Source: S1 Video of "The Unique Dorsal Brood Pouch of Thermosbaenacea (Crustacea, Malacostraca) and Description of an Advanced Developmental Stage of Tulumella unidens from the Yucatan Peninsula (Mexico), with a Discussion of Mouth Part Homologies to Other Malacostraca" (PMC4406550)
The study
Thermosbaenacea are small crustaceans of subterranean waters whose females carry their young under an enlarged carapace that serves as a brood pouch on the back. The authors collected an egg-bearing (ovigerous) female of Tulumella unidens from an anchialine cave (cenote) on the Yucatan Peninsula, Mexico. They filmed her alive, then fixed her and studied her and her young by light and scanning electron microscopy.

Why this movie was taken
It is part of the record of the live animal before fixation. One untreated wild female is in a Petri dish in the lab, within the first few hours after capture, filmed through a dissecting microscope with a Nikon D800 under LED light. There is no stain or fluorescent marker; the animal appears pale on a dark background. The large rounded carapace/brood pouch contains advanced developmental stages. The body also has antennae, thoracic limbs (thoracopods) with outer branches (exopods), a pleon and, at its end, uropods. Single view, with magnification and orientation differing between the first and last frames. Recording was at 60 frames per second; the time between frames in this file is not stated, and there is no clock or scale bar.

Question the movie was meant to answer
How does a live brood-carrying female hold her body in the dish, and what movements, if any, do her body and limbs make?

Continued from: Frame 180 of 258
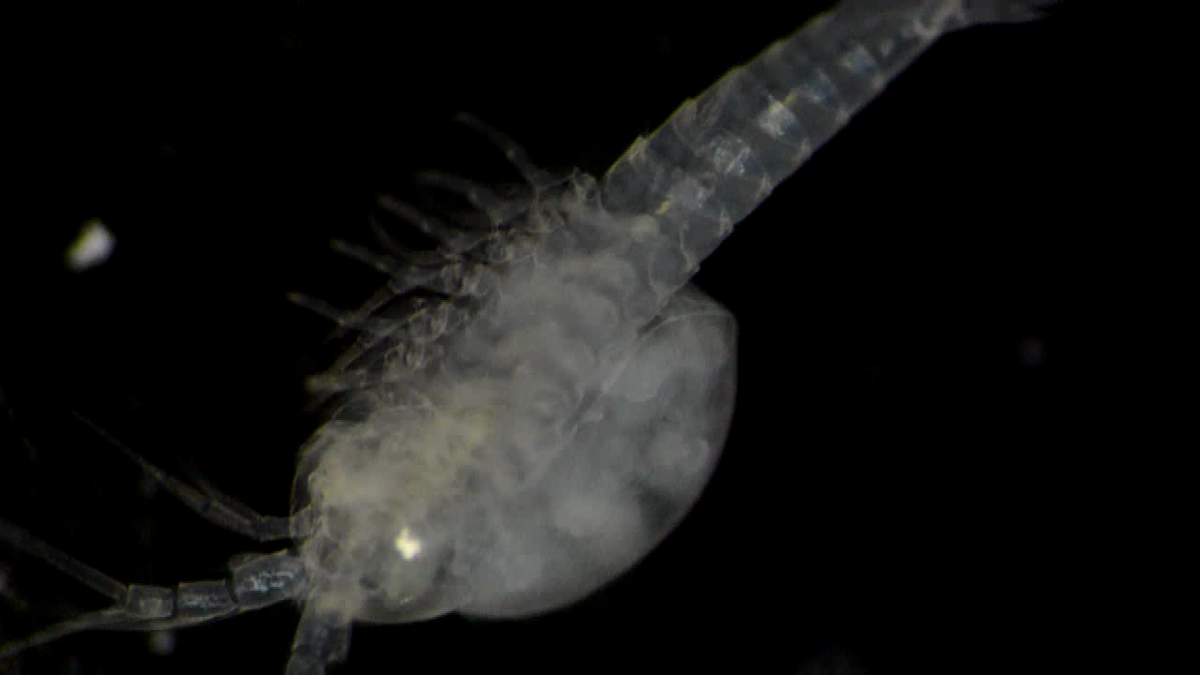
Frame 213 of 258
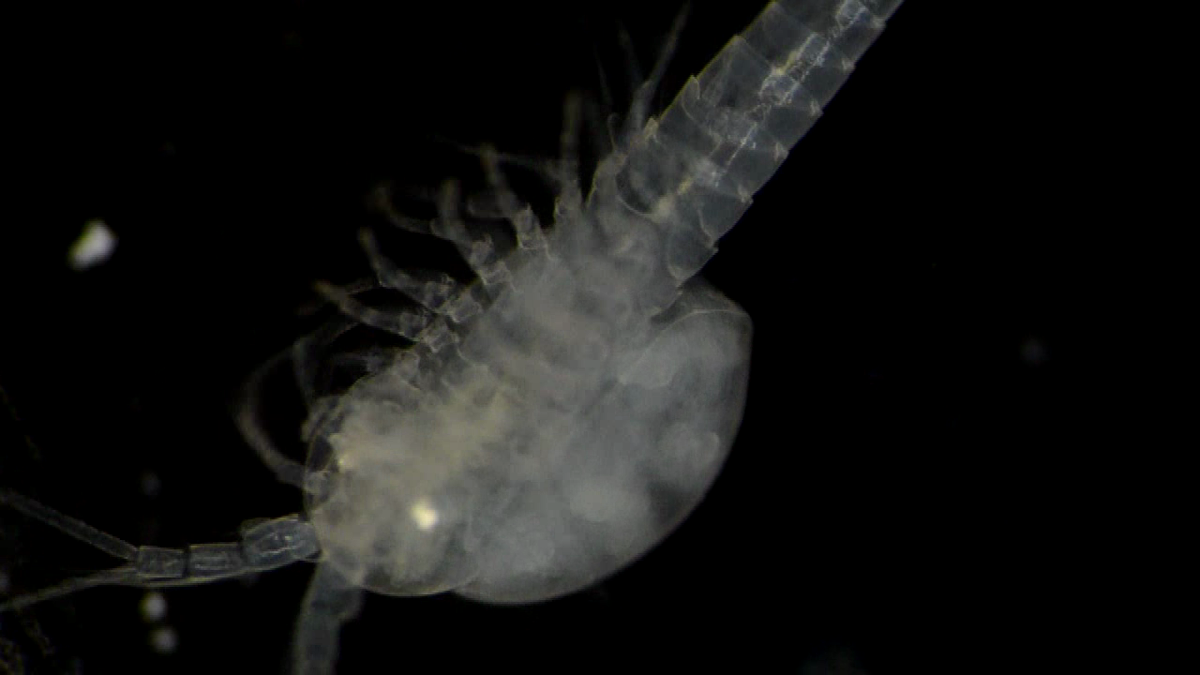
The female stays quiet for most of the interval, then curls slightly toward her leg side. Late on, her pleon tilts that way while her head also shifts that way. Both ends closing toward the belly fits contraction of ventral flexors, chiefly near the pleon's base, better than whole-body rotation. Before this she backs only slightly from the wall.

Her legs lean headward at first, the rear ones folding and re-extending, then almost the whole row rises and the hindmost splay toward the pleon. The second antenna, previously still, whips back toward the legs into a tight curve, while the wall-facing antennule barely moves. That independence points to muscles at the antenna's own base.

Briefly, focus reveals limbs lying over the trunk, probably the nearer side's legs, supporting the idea that she rests on her flank. The pleon's blocks resolve into fine, broken lengthwise lines, so gut remains as possible as muscle. The brood masses keep their arrangement.

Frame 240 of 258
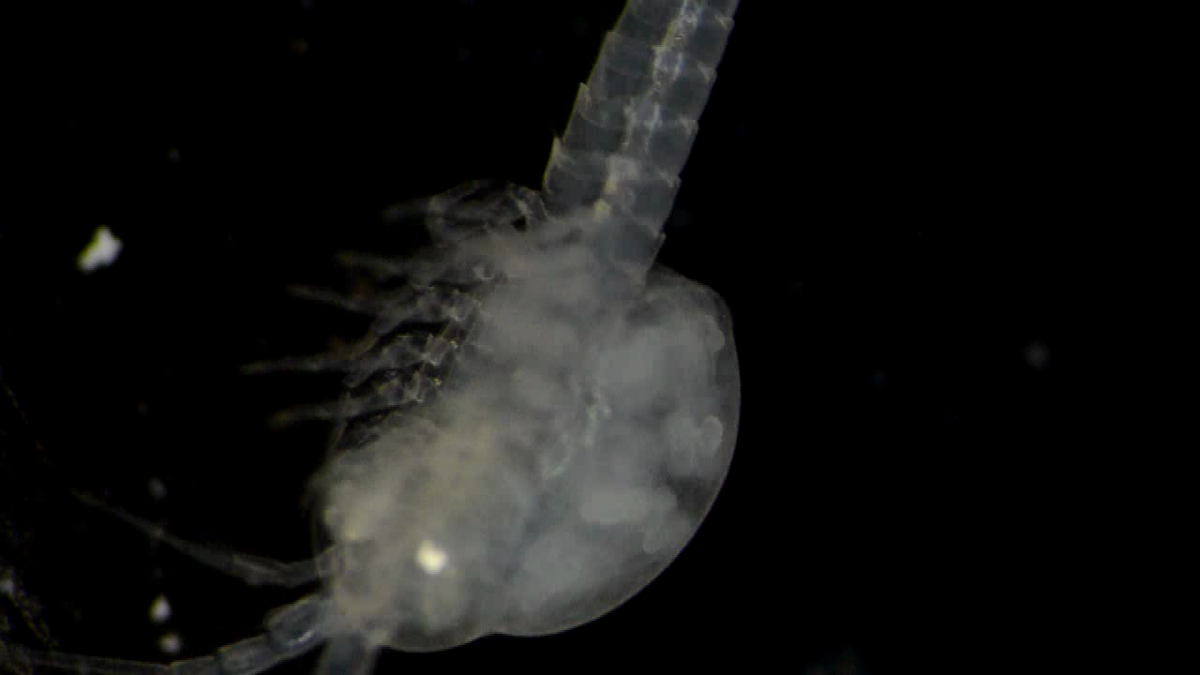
The female pivots as a unit: her head swings toward the pouch side while her rear trunk and pleon swing toward the leg side, mostly in the latter half. Particles stay nearly fixed, so this is real turning. Her pleon turns about 25 degrees and her trunk roughly half that, so flexors near its base probably add to a rotation driven partly by the legs.

Early on, her splayed rear legs sweep headward, then the row lies folded; finally the legs spread again while the hindmost curl beside the pleon's base. Such uneven strokes could supply turning force.

Her second antenna uncurls forward almost at once, so the earlier whip was brief. The pouch-side antennule flicks repeatedly, folding to a stub or a hairpin and re-extending each time. At the last of these flicks the wall-facing antennule joins it, whipping toward the legs and back within a few frames as the main turn begins. Antennular flicks in other crustaceans sample odours [PMC3892349]; here they come with renewed leg beating and turning, as before.

A bright, crumpled line reappears between trunk and brood, and the pleon's line becomes nearly continuous, suggesting renewed roll. Rounded outlines sharpen at the pouch's edge, possibly parts of young, without proof of independent movement.

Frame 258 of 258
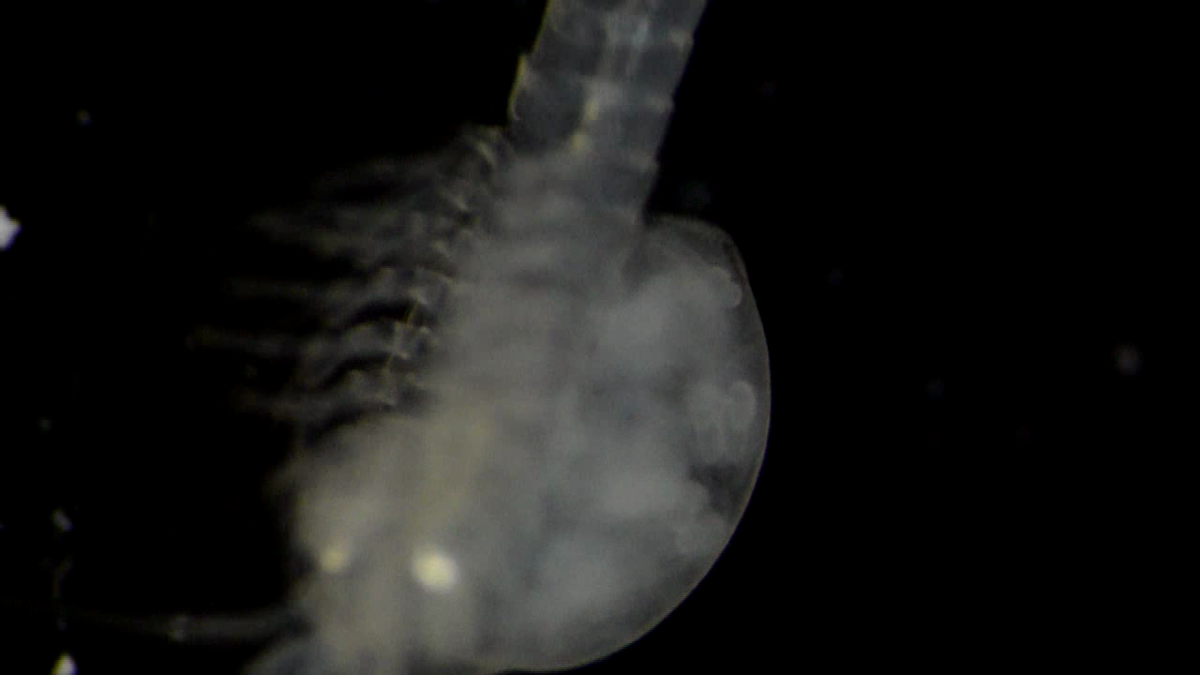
The female first finishes her turn, then backs slightly away from the wall, still beating her legs. Early on, her head swings toward the pouch side while her rear trunk turns toward the leg side. Her pleon tilts briefly toward the pouch side, then returns as her whole body slips tailward past nearly fixed particles, even after allowing for the strongly enlarging view.

Her hindmost leg uncurls and flicks toward the pleon, rejoins the row, then flicks again, while legs ahead change less. This repeat shows that hind legs can stroke somewhat independently, but does not establish a wave. The second antenna swings headward early and then mostly holds.

Rounded outlines at the pouch edge keep their order, so they are probably folded parts of young carried passively; softening focus prevents a firmer reading. Across the movie she combines nearly stationary leg beating with pivoting, pleon flexion and antennal sweeps, without sustained swimming. Her flank-down posture may partly reflect confinement in the dish.

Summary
The female carries her young beneath an enlarged carapace on her back, opposite the legs. Elapsed time is unknown, so I give frame numbers. Her activity comes in bouts. Thoracopods beat strongly at about 10–75, 130–160 and 206–258, often with neighbours at different stroke stages. Between bouts (about 80–128 and 163–206) the front legs hold a nearly still, headward-leaning row, with occasional rear-leg beats, as at 113–119. Fast antennular flicks fall within or at the edge of the bouts (26–29, 64–66, 71–75, 129–131, 144–149, 154–157, 220–235), and none was seen in the pauses. Beating yields only small advances (71–73) and retreats (139–148, 250–258). Her larger movement is turning: her pleon ends roughly a right angle from its starting direction. Her trunk turns about 60–75 degrees the same way, so whole-body rotation supplies most of this. Flexion near the pleon's base adds the rest, clearest at 1–40, 132–148 and 208–240. The brood rides along without resolvable movement of its own.

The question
The movie answers this partly. She is held in side view, probably lying on her flank, with her belly and legs opposite the pouch (frames 1, 71, 139); nearer-side legs seen over her trunk support this (184–192). Her pleon begins nearly straight, bends toward the leg side, then comes closer to the trunk's line at 180. The moving parts are clear: thoracopods beating in bouts, pleon flexing, uropods closing and spreading (17–23), antennules flicking singly or as a pair, second antennae sweeping (13–17, 207–214), and the body pivoting (34–96, 162–180, 228–246). Stroke rate, order of beating and exopod action cannot be measured. Dish confinement and the single view leave her natural posture unknown, and close framing hides her uropods at the end.

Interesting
Antennular flicks, leg beating and body turns start and stop together. In other crustaceans flicking samples odours and flow [PMC3892349], so she may sample the water whenever she moves, or both may belong to a disturbance response. I am fairly sure of the timing, not of the reason. Longer recordings with added odour or vibration would separate these.

Leg beating brings little travel. It could ventilate her or stir water near the pouch, or simply reflect poor purchase while lying on her flank. Tracking tracer particles around brooding and non-brooding females, free and confined, would test this.

A compact bright body stays in her head throughout, and a fainter spot shows nearer the legs at 155–162 and again at 258, when focus shifts. It moves with her, so loose debris is unlikely. A similar bright body appears in the head in two companion clips of brooding females, though these may show the same animal. It could be a mineral concretion or gland deposit, the fainter spot perhaps its partner on the other side. Polarised light, sections and elemental analysis would help.

Rounded outlines along the pouch edge keep their order. During the pauses the brood masses move with the carapace to within about a pixel, but motion during bouts cannot be separated. A companion close-up from the same study is titled as showing young moving in the pouch, so the stillness here may partly reflect low magnification. Stabilised, closer filming could test this.

